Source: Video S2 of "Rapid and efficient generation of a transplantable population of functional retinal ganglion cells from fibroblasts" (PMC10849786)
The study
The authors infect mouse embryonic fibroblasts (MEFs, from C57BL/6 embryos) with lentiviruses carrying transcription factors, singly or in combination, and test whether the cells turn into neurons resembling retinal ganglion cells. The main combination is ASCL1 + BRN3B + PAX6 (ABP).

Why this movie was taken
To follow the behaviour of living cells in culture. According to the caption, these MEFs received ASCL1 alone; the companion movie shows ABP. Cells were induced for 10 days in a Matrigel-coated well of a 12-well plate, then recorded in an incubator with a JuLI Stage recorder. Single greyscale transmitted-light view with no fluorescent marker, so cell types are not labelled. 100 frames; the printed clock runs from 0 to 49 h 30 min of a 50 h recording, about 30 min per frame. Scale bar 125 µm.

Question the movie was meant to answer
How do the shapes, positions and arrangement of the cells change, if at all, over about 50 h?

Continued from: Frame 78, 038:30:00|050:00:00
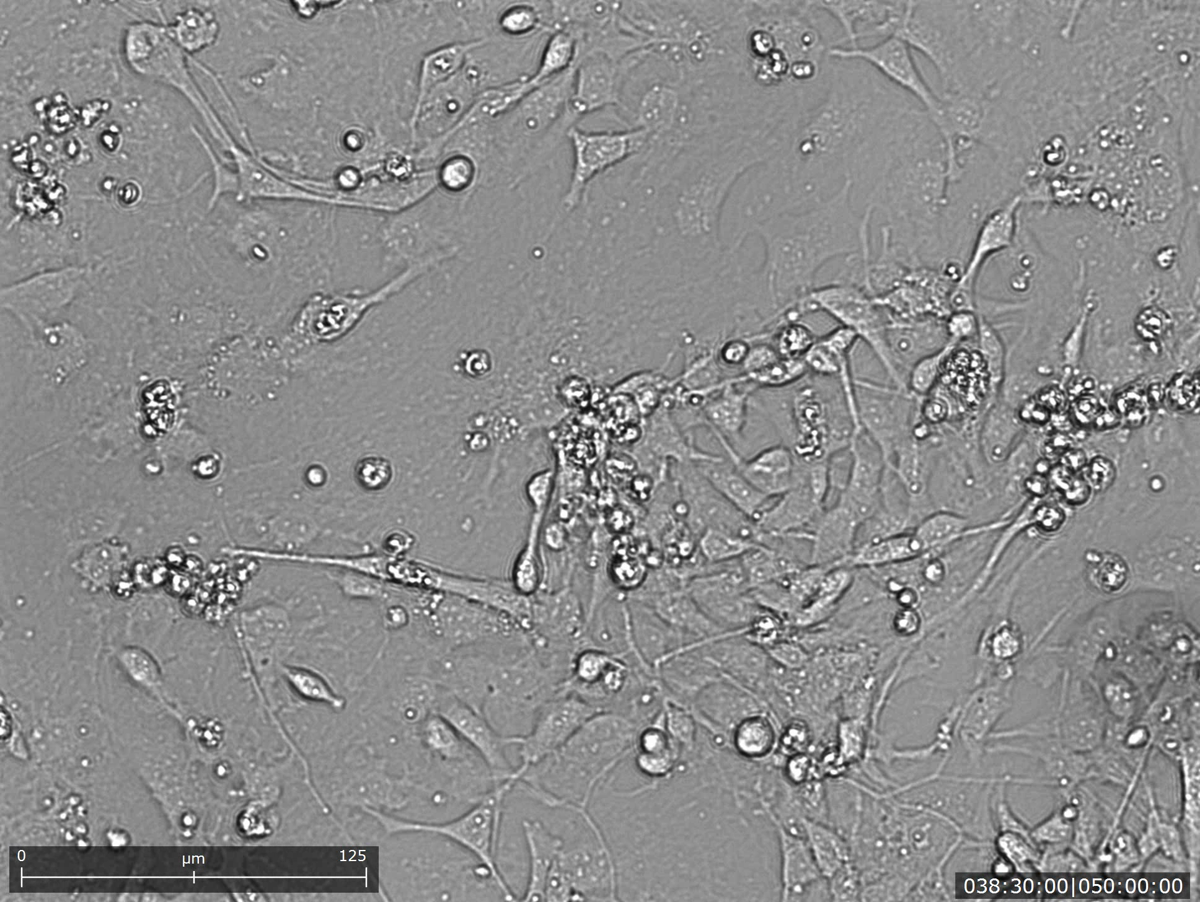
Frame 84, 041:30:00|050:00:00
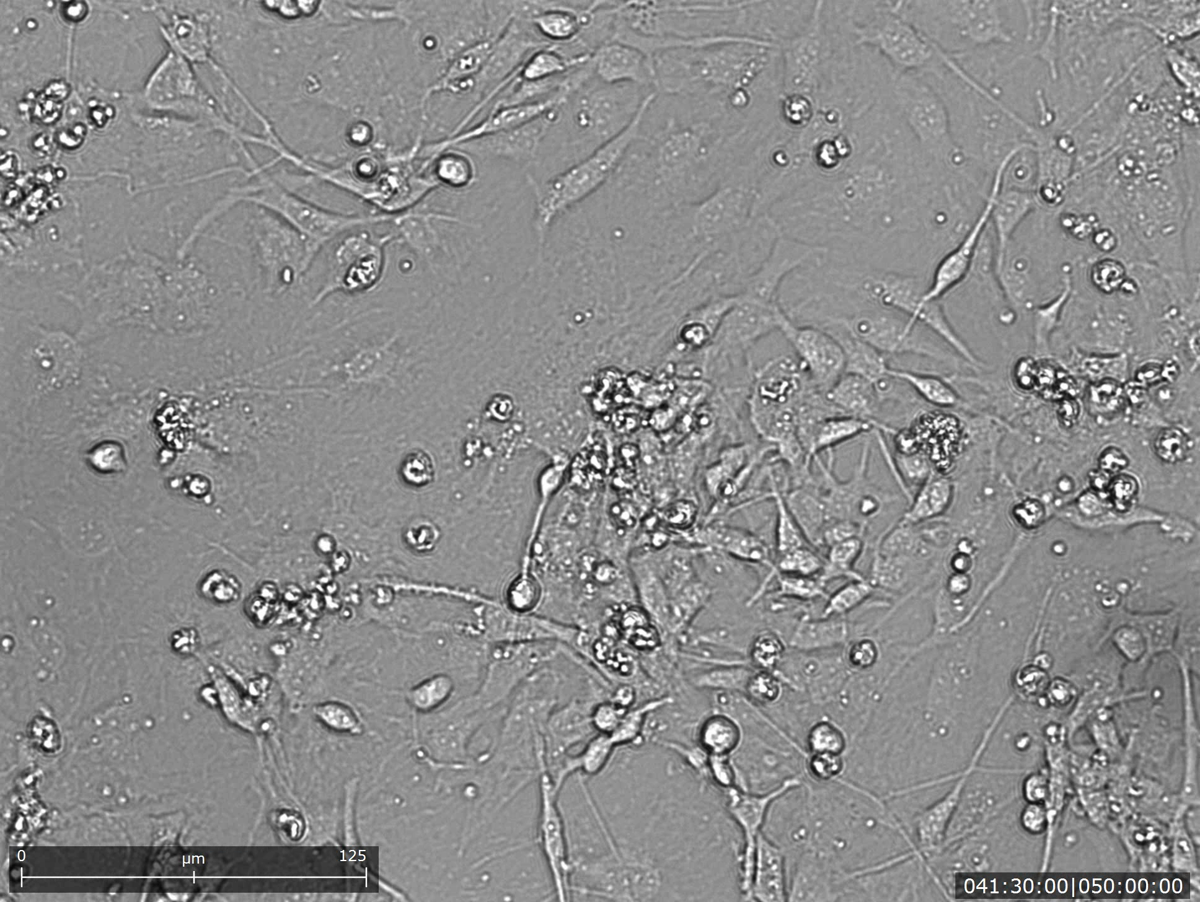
The cells of the interlaced patch below the centre contract as a group, and their shared sheet lets go. Neighbours crowd into a ridge by 39:30–40:00, a clear gap opens beneath from about 40:30, and by 41:00 the lower margin is a taut cord. By 41:30 it has broken into short, pointed cells. Actomyosin tension beating adhesion would explain this; no settled network forms.

The vacuolated spindle apparently crawls inward. Its granules move about 55 µm toward the central group by 40:30 while its outer end holds; that end then withdraws roughly 50 µm, mostly after 41:00. This is late release of a trailing process, and adjacent rounded bodies shift the same way.

The spindle reaching the right-hand cord loses its process by 39:00, and the cord later splits into clusters.

The giant drifts some 20–25 µm at a fairly even pace. By 41:30 its ridged skirt has shrunk to a small, smooth, pale lobe beside a compact granular mass. The lobe could be its own remaining cytoplasm or a neighbour pressed against it, so the suggestion of recovery is weaker and viability is open again.

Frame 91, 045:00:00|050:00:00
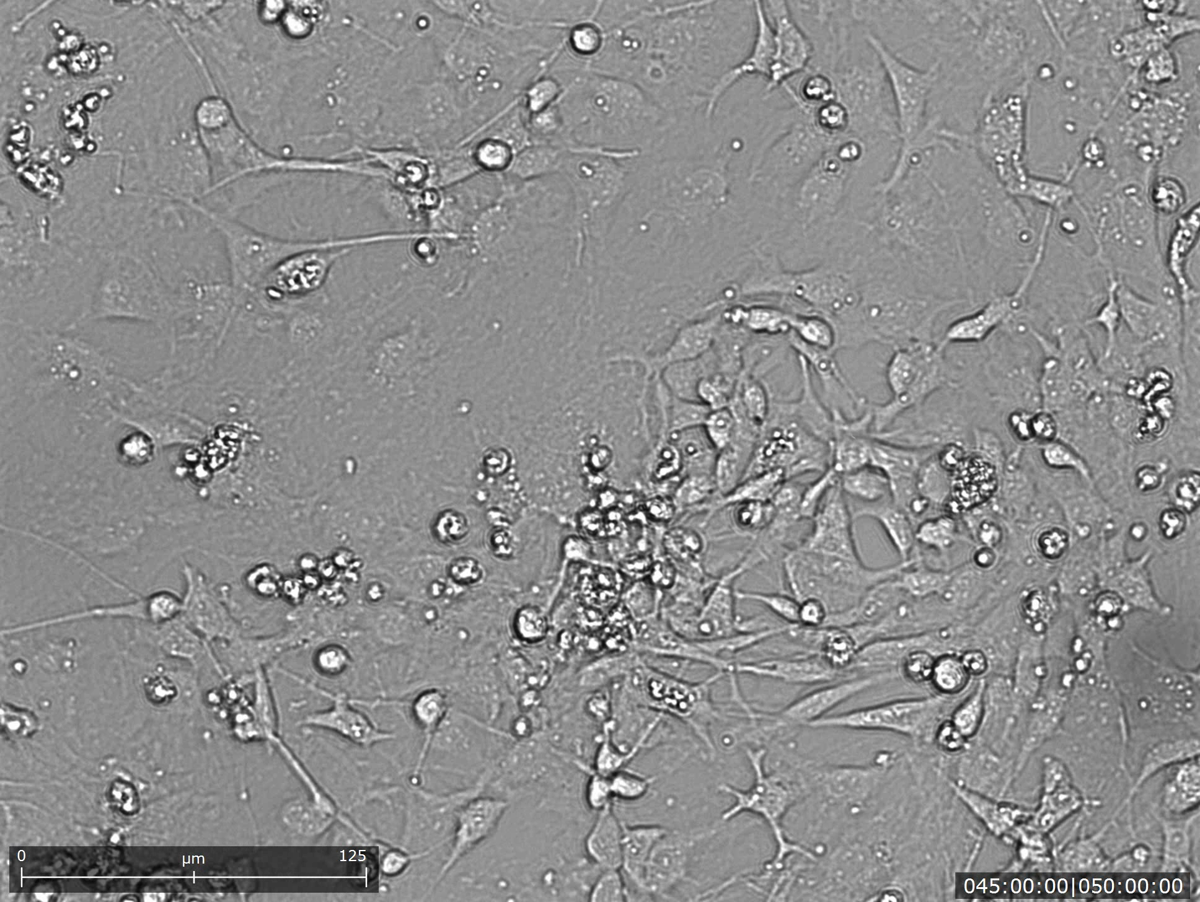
The cells rebuild tension where the lower edge of the central patch had let go. By 43:00 spindle cells cross the opened space, and by 44:30–45:00 several lie side by side in a loose fan reaching right from the central clump. Re-spreading followed by mutual alignment would explain this; whether these are the same short, pointed cells cannot be traced.

A large smooth sphere at this edge travels about 85 µm in two bursts, before 42:30 and after 44:00, ending on the fan. Staying round throughout, it was probably towed. A granule-laden spindle, possibly the vacuolated one, emerges beside the clump and apparently moves about 90 µm outward by 44:00, spreads, then returns nearly 80 µm within an hour, so outgrowth here is reversible.

Rounded bodies of the upper clump shift some 40 µm downward, and the teardrop's strand shortens after 44:00. At the upper left, the pale cell that had flattened earlier creeps about 20 µm while its long process, which had shared a bundle with neighbours, is pulled into a single straight shaft of about 80 µm, so this is a process kept and tightened, not a new one. The giant stays compact, drifting some 20 µm, viability unresolved.

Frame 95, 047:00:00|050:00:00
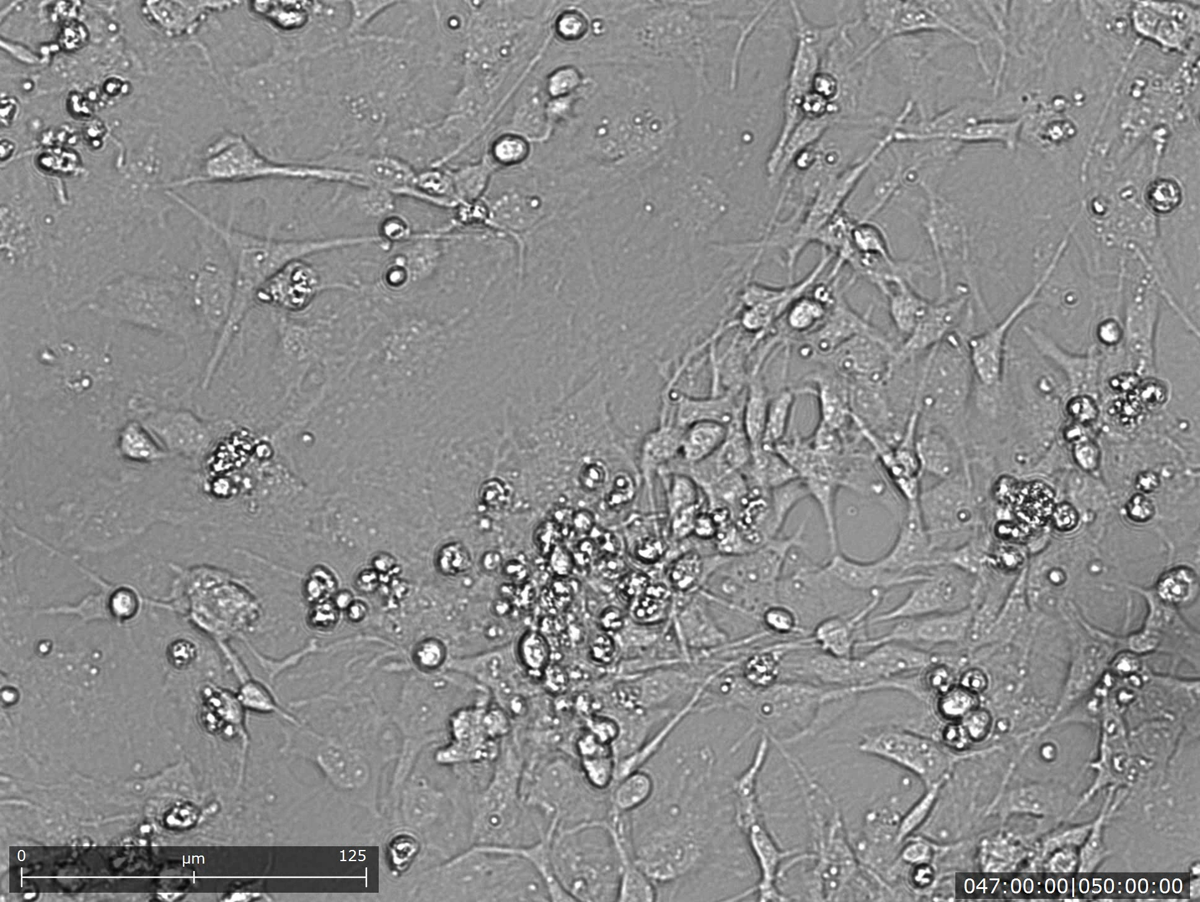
The cells of the interlaced patch pull a gap open and then bridge it again. The opening, about 17 µm wide at 45:00, nearly doubles in width by 45:30 behind smooth, concave margins, as expected where contraction outpaces adhesion. By 46:00 it is at its widest, about 35 µm, with a second gap beside it. An elongated cell crosses by 46:30, and by 47:00 spread cells leave only a smaller opening. Meanwhile the patch's upper arc gives way to an oblique chain reaching elongated cells some 60 µm above, so the group is redistributing as well as contracting. To the left, the central rounded bodies crowd together, densest at about 46:30.

Below centre, a branched cell apparently loses its side processes and becomes bipolar by 46:00. At the lower left, a spindle's body seems to move about 40 µm up its own process, mostly after 46:00. Such plasticity still argues against settled neurites, though the upper-left cell keeps its 80 µm process.

The giant stays compact and ends about 24 µm away, most of the move made by 46:00, as rounded bodies crowd its margin. Towing would explain this; viability remains unresolved.

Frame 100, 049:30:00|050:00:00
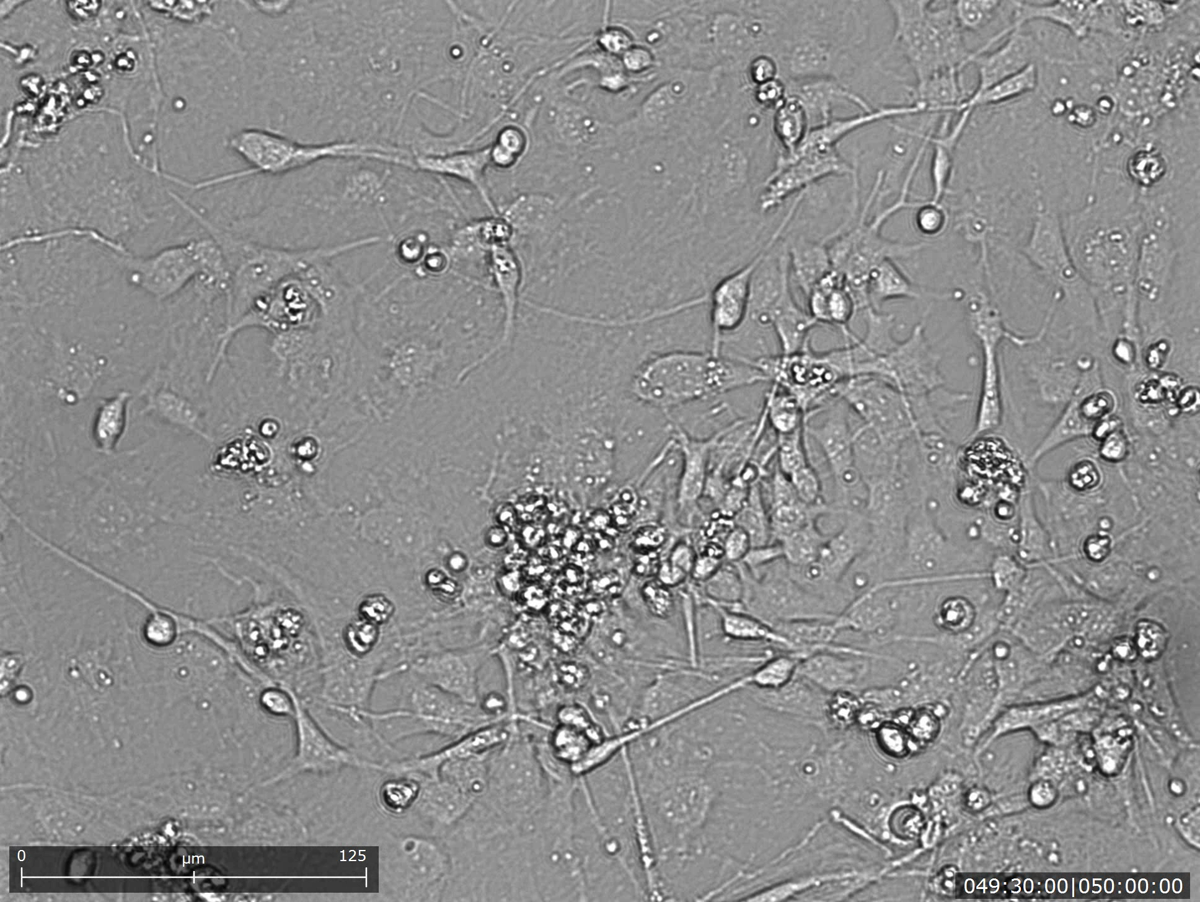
The cells end the recording as they began it, with contraction and crawling outpacing any lasting network. The central rounded bodies loosen by 48:00–48:30, then draw together over the last hour, starting by 49:00, into a dense mass roughly 55–60 µm wide. They had been about as dense at 46:30, so this is one more cycle of gathering and loosening. Contraction of an underlying sheet would produce it; mutual adhesion may help, and their viability is unknown.

Below centre, a spindle cell advances along its own process, apparently from about 47:30 and in fairly even steps of 15–20 µm each half hour, covering some 50 µm after 48:00 and leaving a long trailing process. Such body translocation occurs in both migrating neurons and bipolar fibroblasts. Spread cells close the patch's opening, while its chain to the upper cells gives way by about 49:00.

The giant drifts about 18 µm in small steps toward a tapered cell that reaches it from above, in keeping with towing; its viability remains open. The upper-left cell still holds the long process it has apparently carried since about 32 h, its body creeping along it, a possible exception, but shape alone cannot establish neuronal conversion.

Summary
The cells act as a migratory, contractile population. They probably crawl by actin-driven protrusion, grip Matrigel through integrins and pull with actomyosin, so attachments repeatedly form, load and fail. At 0 h, thin spread cells, spindles with long processes, scattered rounded bodies and vacuolated, granule-packed cells already coexist. The largest of these, the giant, alternates between spread and compact states while travelling until about 31:00, then rounds up by 31:30; a spread skirt around 38:00–38:30 has largely withdrawn by 41:30, and its viability stays unresolved. Spindle cells gather into an interlaced patch by 13 h, which loosens, regroups, contracts to a taut cord at 41:00, breaks by 41:30 and is partly re-bridged by 45:00. Most processes are temporary: cell bodies advance along them (15–19 h, 21–23 h, 47–49:30), retract (24:30–26:30) or lose them. Some rounded cells respread (34:30–36:30), while others stay round without dividing: one large tethered sphere can be followed from about 19 h to the end. Rounded bodies, apparently towed by attached cells, crowd centrally by 46:30, loosen by 48:00–48:30 and gather again by 49:30.

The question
The movie answers partly. Shape, position and arrangement change throughout: cells spread, round, extend and withdraw processes, and move tens of micrometres within hours. Over 50 h refractile material becomes about 30% more unevenly spread without increasing in area, so cells and debris gather into a shifting central patch, but I saw no stable, progressively branching network. Two exceptions lie at the upper left: a strand visible in the same place from about 17:30 to 34:30, and a pale cell that apparently keeps a long process from about 32 h to the end while its body moves along it. The companion recording of ABP cells is a different field: there, clusters are already joined by long, taut, cable-like processes at 0 h, and arrangements last longer. One field of each cannot show that the factors cause the difference. Whether ASCL1 makes neurons here is not answered: there are no markers or empty-vector control, and the first ten days went unrecorded.

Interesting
1. Cell bodies move along their own leading processes (15–19 h, 47–49:30; slowly in the upper-left cell from 34:30), and one reverses (24:30–26:30). This could be neuron-like nuclear translocation or bipolar fibroblast crawling. The movement is well supported; identity is not. Test by filming a nuclear label and a doublecortin reporter against empty-vector MEFs, then staining the tracked cells for TUJ1.

2. The giant granular cell migrates, then rounds within an hour (30:30–31:30). It may be senescent, multinucleate or loaded with engulfed material. I am confident of the rounding but not the cause. Test with DNA and lysosome dyes, senescence-associated β-galactosidase, macrophage markers and live annexin V.

3. Rounded bodies line up with stretched cells, scatter when tension seems to fail (27:00–27:30) and repeatedly gather and loosen centrally (46:30–49:30). Living cells may sweep up dying ones by contraction; this is moderately likely, and mutual adhesion is an alternative. Test with viability dyes, traction-force imaging and blebbistatin.

